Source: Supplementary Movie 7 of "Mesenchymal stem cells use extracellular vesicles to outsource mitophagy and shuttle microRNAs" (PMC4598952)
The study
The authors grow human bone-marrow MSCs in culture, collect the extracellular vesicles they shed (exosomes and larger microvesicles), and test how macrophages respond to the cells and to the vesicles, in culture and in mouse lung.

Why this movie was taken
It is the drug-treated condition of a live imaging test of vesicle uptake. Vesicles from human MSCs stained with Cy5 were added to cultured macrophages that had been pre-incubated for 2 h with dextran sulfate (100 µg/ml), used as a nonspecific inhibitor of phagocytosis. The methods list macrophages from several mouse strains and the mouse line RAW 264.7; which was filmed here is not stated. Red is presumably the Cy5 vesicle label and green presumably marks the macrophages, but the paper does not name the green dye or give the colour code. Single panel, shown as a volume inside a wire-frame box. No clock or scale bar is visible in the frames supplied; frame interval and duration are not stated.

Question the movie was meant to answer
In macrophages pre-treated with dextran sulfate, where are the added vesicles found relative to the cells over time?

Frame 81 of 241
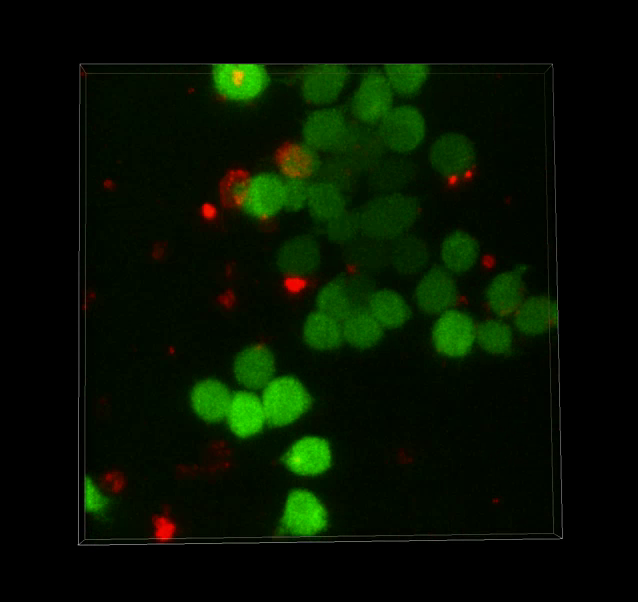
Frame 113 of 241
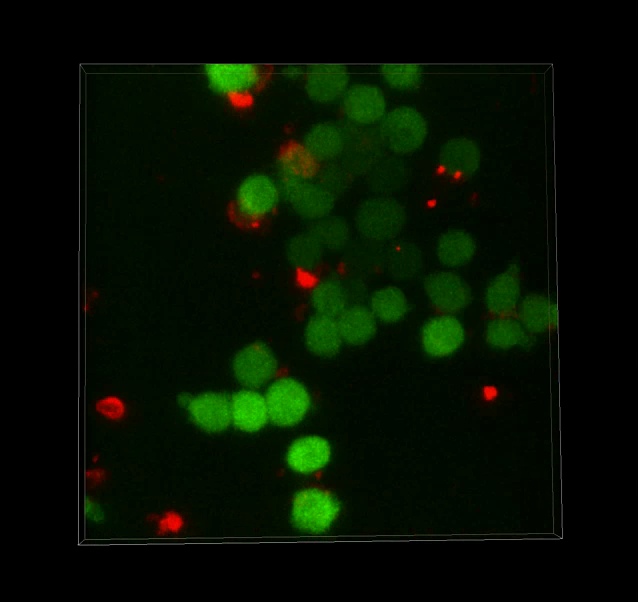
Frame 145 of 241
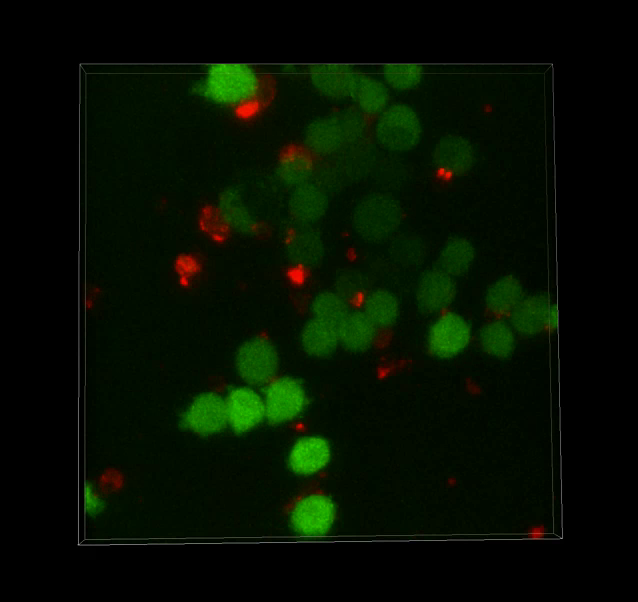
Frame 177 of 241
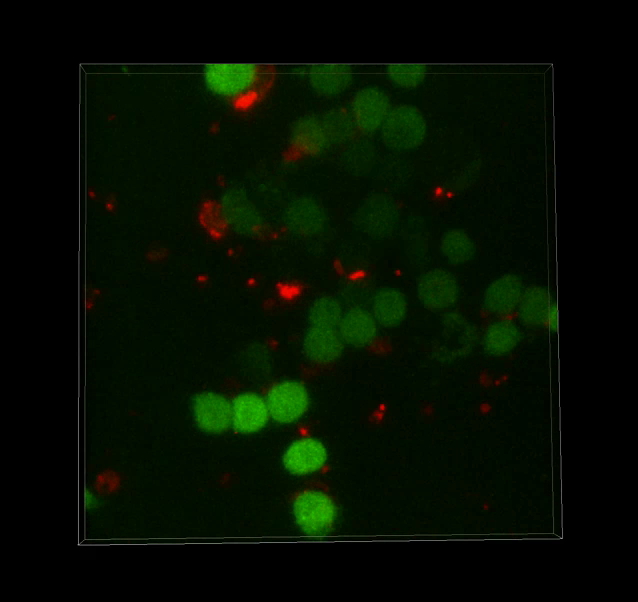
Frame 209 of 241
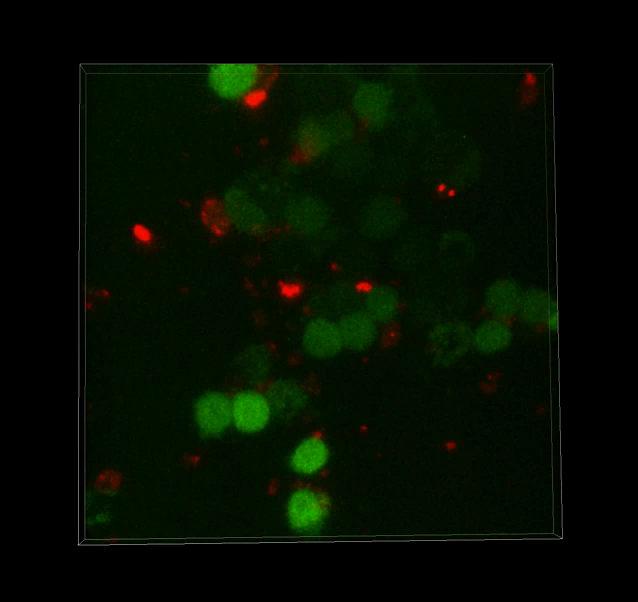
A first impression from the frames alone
The first macrophages to empty are mostly those already carrying Cy5 material. Seen: the early label losses are concentrated in cells that earlier held or overlapped Cy5. These are the cup-former (emptied by about 145), the right-hand cell with Cy5 points at its edge at 124-138 (a ghost by 158), the upper-right cell with the pair (faint by 165), and the cells at the first large body and the compact aggregate (faint by about 172). Inference: contact with the material may hasten membrane failure, for example through a stalled engulfment, dye phototoxicity or toxic debris. Alternatively, failing cells may be stickier. Counterexamples exist: right-hand cluster cells with Cy5 at their borders keep their label to 241. The link is therefore a hypothesis from a small, unblinded set.

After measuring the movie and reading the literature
First macrophages to empty often bore vesicle clumps
In one movie of drug-treated macrophages, 19 of 29 tracked cells suddenly lost their green dye, and four of the first six to do so had long carried large or persistent clumps of labelled material, although a fifth heavily loaded cell kept its dye nearly to the end and the cause is untested.

The deciding tests cannot be run: the paper's movies include no no-vesicle, unlabelled-vesicle or low-light control, and no viability dye. What follows is an association in one field.

The film was made to show dextran sulfate keeping vesicles outside macrophages. It also shows macrophages failing. Of 29 tracked cells, 19 lose their green dye in a step while neighbours stay bright. In nine cells examined closely, about six clearly enlarge or leave a ghost. That looks like membrane rupture, but rupture is inferred.

The reader said the first to empty were mostly those carrying Cy5. The first six losses are at frames 141, 153, 165, 169, 169 and 173. Four of the six carried heavy, lasting Cy5: the cup cell, the cell with paired spots, the cell at the compact aggregate and the cell at the first large body. Contact began 80-152 frames earlier. Four of the five most loaded cells are in the first six (p=0.003), and all 18 settings of a time-varying test give an early excess. The other two early cells had little Cy5, including the right-hand cell that the reader counted.

Several measurements go against the link. The large top-left cell is loaded from about frame 73 and empties only at 233. Two moderately loaded cells empty at 225 or never. Over the whole movie the test is significant in only 6 of 18 settings, and load correlates with loss time only weakly (rho=-0.36, p=0.054). There is no association after frame 181, and seven cells empty with no Cy5 detected in the preceding 11 time points.

So load is neither needed nor sufficient. I favour general stress on the field with loaded cells tending to fail early; whether load hastens failure, marks frail cells or is chance among five cells cannot be told.

Movie 6, without dextran sulfate, shows no emptying, but in 3-4 cells and about 20 time points, against a first loss at time point 36 here. Movies 3 and 5 cannot test it.

The passages I found describe surface accumulation and a cap. Fig. 7a is the untreated condition; Supplementary Fig. 4A shows lower cytokines without a viability control. Load-dependent macrophage death is known for bacterial aggregates (PMC5319838), with an opposite result for asbestos (PMC6549298). The useful message is a caution: this uptake-inhibition film contains widespread macrophage dye loss that the passages I read do not mention.

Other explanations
1. Chance or post hoc selection on a background of general death (about 25%). For: permutation p up to 0.66 and below 0.05 in only 6 of 18 settings; five loaded cells. Against: early excess in 18 of 18 settings, though these share the same few cells and are not independent.

2. Reverse order, failing cells are stickier (about 12%). For: PMC6294780 reports annexin V binding 9-12 min before rupture. Against: contact leads by 20-38 time points; the interval is unknown, so not excluded.

3. Contact injury by a stalled cup or debris (about 10%). For: cell 10 holds a cup-like contact about 80 frames before loss; particle-linked macrophage lysis is known (PMC7210277, PMC5319838). Against: cell 0; PMC6549298, where frustrated phagocytosis alone did not kill at once.

4. Local Cy5 photodamage (about 5%). For: cyanine dyes can be phototoxic elsewhere (PMC8161535). Against: cell 0; no light dose known; unloaded cells empty too.

5. Display artefact: bleaching, occlusion, focus (about 3%). Against: abrupt single-cell steps, ghosts in about six of nine close-ups, neighbours unchanged. The slow fade and rising green background (3 to 14) are a separate trend, possibly leak, bleaching or display.

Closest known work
Nearest: PMC5319838 (opened by keyword). Time-lapse of single macrophages; internalised M. tuberculosis aggregates kill, more often and sooner with size. Same: load of each cell tied to its time of death. Differs: live pathogen, internalised, 80 h.

PMC7210277 (opened): membrane damage by M. tuberculosis or silica leads to lytic death. Differs: pathogen or crystal, inflammasome markers measured.

PMC6294780 (opened): swelling then sudden rupture in toxin-triggered pyroptosis. Same: morphology. Differs: no particles.

PMC6549298 (opened): asbestos in RAW 264.7; over 96% alive at 24 h, leakage only when a fibre was pulled out. A contrary result for contact alone.

PMC8161535 (opened): phototoxicity of cyanine mitochondrial dyes. Differs: dye inside other cells.

PMC5699187 (abstract only): dye artefacts in vesicle uptake.

Left as new: only that, in this one film, Cy5 vesicle load goes with early dye loss in dextran sulfate-treated macrophages. My ten searches returned no such report, which is not proof of absence.

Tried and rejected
Bleaching or focus as cause of the steps: rejected by abrupt single-cell drops with neighbours unchanged. Brightness, fade, position, neighbour count as predictors of early loss: none significant, low power. Neighbour-to-neighbour spread: pair difference 8.5 against 9.9 time points, p=0.27, not shown. Cell 28 as an early Cy5-free loss: left out as overlap with 17; if it or 17 emptied at f129-141 the link weakens. First, uncorrected red measure missed cell 0 and counted green bleed; replaced by bleed-corrected, cell-sized discs. Step times of dim cells 21, 27 and 29 are less certain. Cell 8's dip near f201 (ratio 0.60) lies at the box edge and was not counted. Movie 6 as negative control: too few cells, too short. Depth as a covariate: no z-stack. Scoring was not blind.

